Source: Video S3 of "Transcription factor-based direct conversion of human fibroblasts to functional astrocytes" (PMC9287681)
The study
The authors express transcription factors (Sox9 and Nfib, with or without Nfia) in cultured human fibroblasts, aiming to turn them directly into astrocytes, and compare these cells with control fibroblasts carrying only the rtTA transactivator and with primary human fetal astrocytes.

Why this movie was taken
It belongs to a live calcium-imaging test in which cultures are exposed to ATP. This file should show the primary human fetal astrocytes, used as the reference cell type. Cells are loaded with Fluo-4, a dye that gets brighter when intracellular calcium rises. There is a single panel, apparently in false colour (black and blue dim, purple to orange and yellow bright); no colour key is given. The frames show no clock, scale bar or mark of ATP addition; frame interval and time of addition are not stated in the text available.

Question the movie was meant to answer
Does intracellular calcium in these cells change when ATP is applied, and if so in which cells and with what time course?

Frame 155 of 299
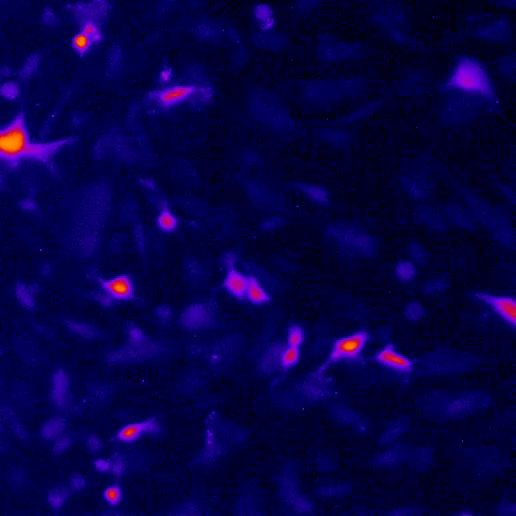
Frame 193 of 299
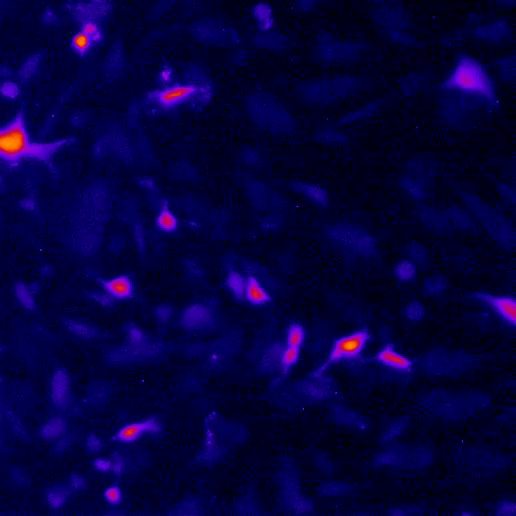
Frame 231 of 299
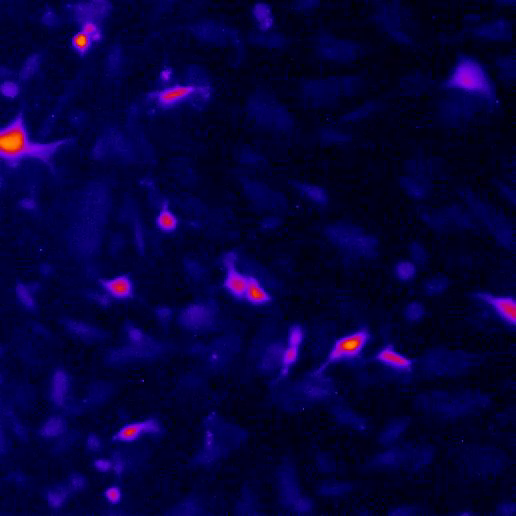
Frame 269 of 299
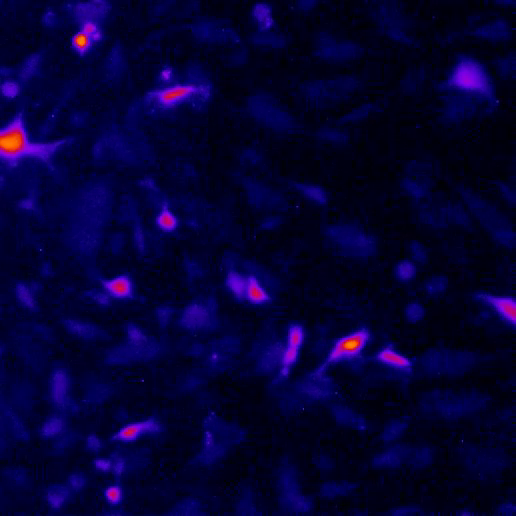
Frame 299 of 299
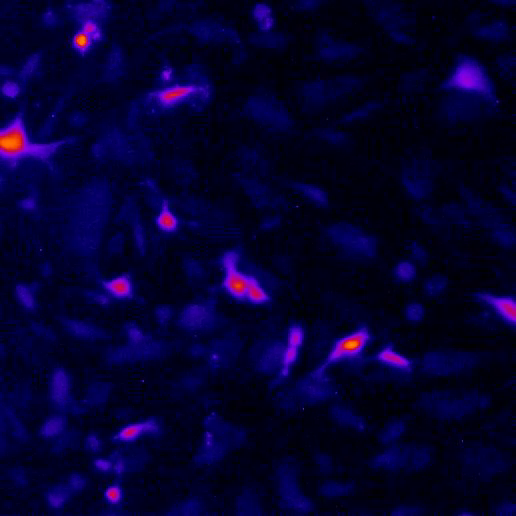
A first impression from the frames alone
A beaded tail appears late below the lower paired cell while that cell's calcium is falling. Seen in the frames: at earlier peaks (frames 79-86, 137-155) the lower cell ends as a rounded body with no clear tail. From about frames 188-205 a thin extension emerges, and by frame 230 the cell looks narrower with a small bright bead at the tip. This persists to frame 299. The notes treat thin processes as merely revealed by calcium. That does not fit here, because the tail is clearest when the body is dimmer than at its first peaks. Inference: possible causes are process extension or retraction beading, a change of cell shape after ATP, compartmentalised calcium in a process, or a small object drifting into place. Purinergic signals can change astrocyte shape and motility, but a link is not shown here.

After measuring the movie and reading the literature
An existing cell process bulges slowly after ATP
In one of 11-14 responding cells in a single film of human fetal astrocytes given ATP, a thin arm that was already faintly visible at the first calcium peak slowly brightened into a bulge next to the cell body while the body itself dimmed; whether this is swelling or local calcium, and whether ATP caused it, is untested.

This rests on one clear cell among 11-14 responding regions in one film. No volume dye, brightfield or no-ATP recording exists, so cause and mechanism are untested.

The first reader saw a beaded tail emerge late from the lower cell of a pair while its calcium was falling. The late bead is real. The emergence of a tail is not. On stretched display a thin process with a small far spot is already visible below the cell at the first calcium peak, frames 79-104. It brightens and dims with the lower cell, not its partner (r 0.90 against 0.07). It is that cell's own arm, so the earlier notes' view that calcium merely reveals thin processes holds for it.

What changes later is the part nearest the body. From about frame 155 it brightens, and it is a separate bulge by about frame 210. Its signal goes from 17 to 35 while the body goes from 83 to 60; their ratio climbs from a flat 0.18 to 0.59. The bright contour moves outward about 8 pixels and stops. Points at the same distance on the free side of the body stay flat, so this is not blur. Drift and focus changes are small.

The likeliest reading, only slightly better than even, is cytoplasm filling the base of an existing process. The rise is steady, unlike a process in the induced-cell film that brightens and dims repeatedly. That same film also weakens my reading: it shows that a process can signal independently of a nearby body, so a lasting local calcium rise stays a serious rival. Also against a simple account, the far spot stops following the body late, and the stretch just beyond the bulge brightens too.

It is rare. A neighbouring cell shows a milder tip change. None of 2-5 responding regions in the fibroblast film, and none of 37-46 in the induced-cell film, shows a progressive bulge.

The paper measures whole-cell responses only. Figure 5A includes this pair, at baseline and one ATP time, with no bulge visible. The supplementary page I take as Figure S6 holds no calcium images. Nearest in print, a purinergic agonist increases size and protrusions of rat astrocytes over hours (PMC9570466); in retinal glia, motility did not depend on calcium transients (PMC8806189). What is left as new is one fast bulge in one human cell, worth a repeat only with a volume dye and a vehicle control.

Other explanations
1. Sustained local calcium rise in the proximal process, little shape change: about 0.30. FOR: Fluo-4 reports calcium; soma-independent process signals seen in mmc3; sustained purinergic calcium rises known in human astrocytes. AGAINST: no oscillation in the bead, the bright contour moves, the far spot does not rise with it. Not excluded.
2. Process or cell tilting into focus, or slight cell-body movement: about 0.12. FOR: soma centroid shifts about 0.5 px, local drift 0.4 px, the far spot narrows. AGAINST: regional sharpness stable, and the neighbour's tail rises only 16 to 19 units from f140 to f290.
3. Compression, colour-table or unmasking artefact: about 0.04. FOR: blocks are visible at single frames (f230), and the soma halo fades. AGAINST: absolute signal doubles smoothly over about 100 frames; same-radius controls are flat.
4. Debris drifting in: about 0.02. AGAINST: grows in place on the axis with fluctuations matching the soma.
5. Outgrowth of a new process: rejected, the far part is visible from f79-96.
Degenerative beading is not testable here (one bulge, no death marker).

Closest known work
Nearest: PMC9570466 (opened, passages): rat cerebellar astrocytes given the P2X7 agonist BzATP (300 uM, 1 h), then filmed every 5 min for 3 h, had larger area, more protrusions and more migration, reversed by antagonist. Same: purinergic stimulation and astrocyte shape. Differs: population averages over hours, different agonist and dose, rat, no calcium dye. Left as new: one bulge in one existing process of one human fetal astrocyte, forming in about 100 s with the soma calcium signal recorded.
PMC3903030 (opened, passages): adult human astrocytes; ATP gives calcium release plus store-operated entry, BzATP a slow sustained rise, also cited for fetal astrocytes. Bears on the calcium rival; whole-cell.
PMC8806189 (opened, passages): Mueller glia with compartmentalised calcium in stalks and processes; motility imaged every 2 min was unaffected by changing calcium transients. Differs: retina, no ATP bulge; a warning against linking the two.
PMC3342170 (opened, passages): NT2-derived human astrocytes with rhythmic calcium oscillations; no process shape change in the passages read.
Not opened, search openings only: PMC5408017 (glutamate-induced astrocyte swelling), PMC4490561 (beads-on-a-string in dying monocytes), PMC8145743 (clasmatodendrosis).

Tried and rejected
New outgrowth: rejected (far part visible from f79-96). Soma halo: rejected by same-radius controls. Drift, regional focus, exact repeats: rejected. Debris: unlikely. Cytoplasm budget: soma sum fell 12133 to 8557 and tail box rose 1033 to 2102 from f160 to f290; falling calcium alone could explain the soma loss, so no conservation is claimed. Linear-detrended correlation gave about 0 after f165 because slow trends dominate; high-passing gave 0.64-0.90; both are reported. The mmc2 spot at (378,49) looks blocky and lies on a dim cell, and I set it aside as unreliable by eye. The mmc3 process at (335,340) was considered as a repeat and rejected because it oscillates reversibly.

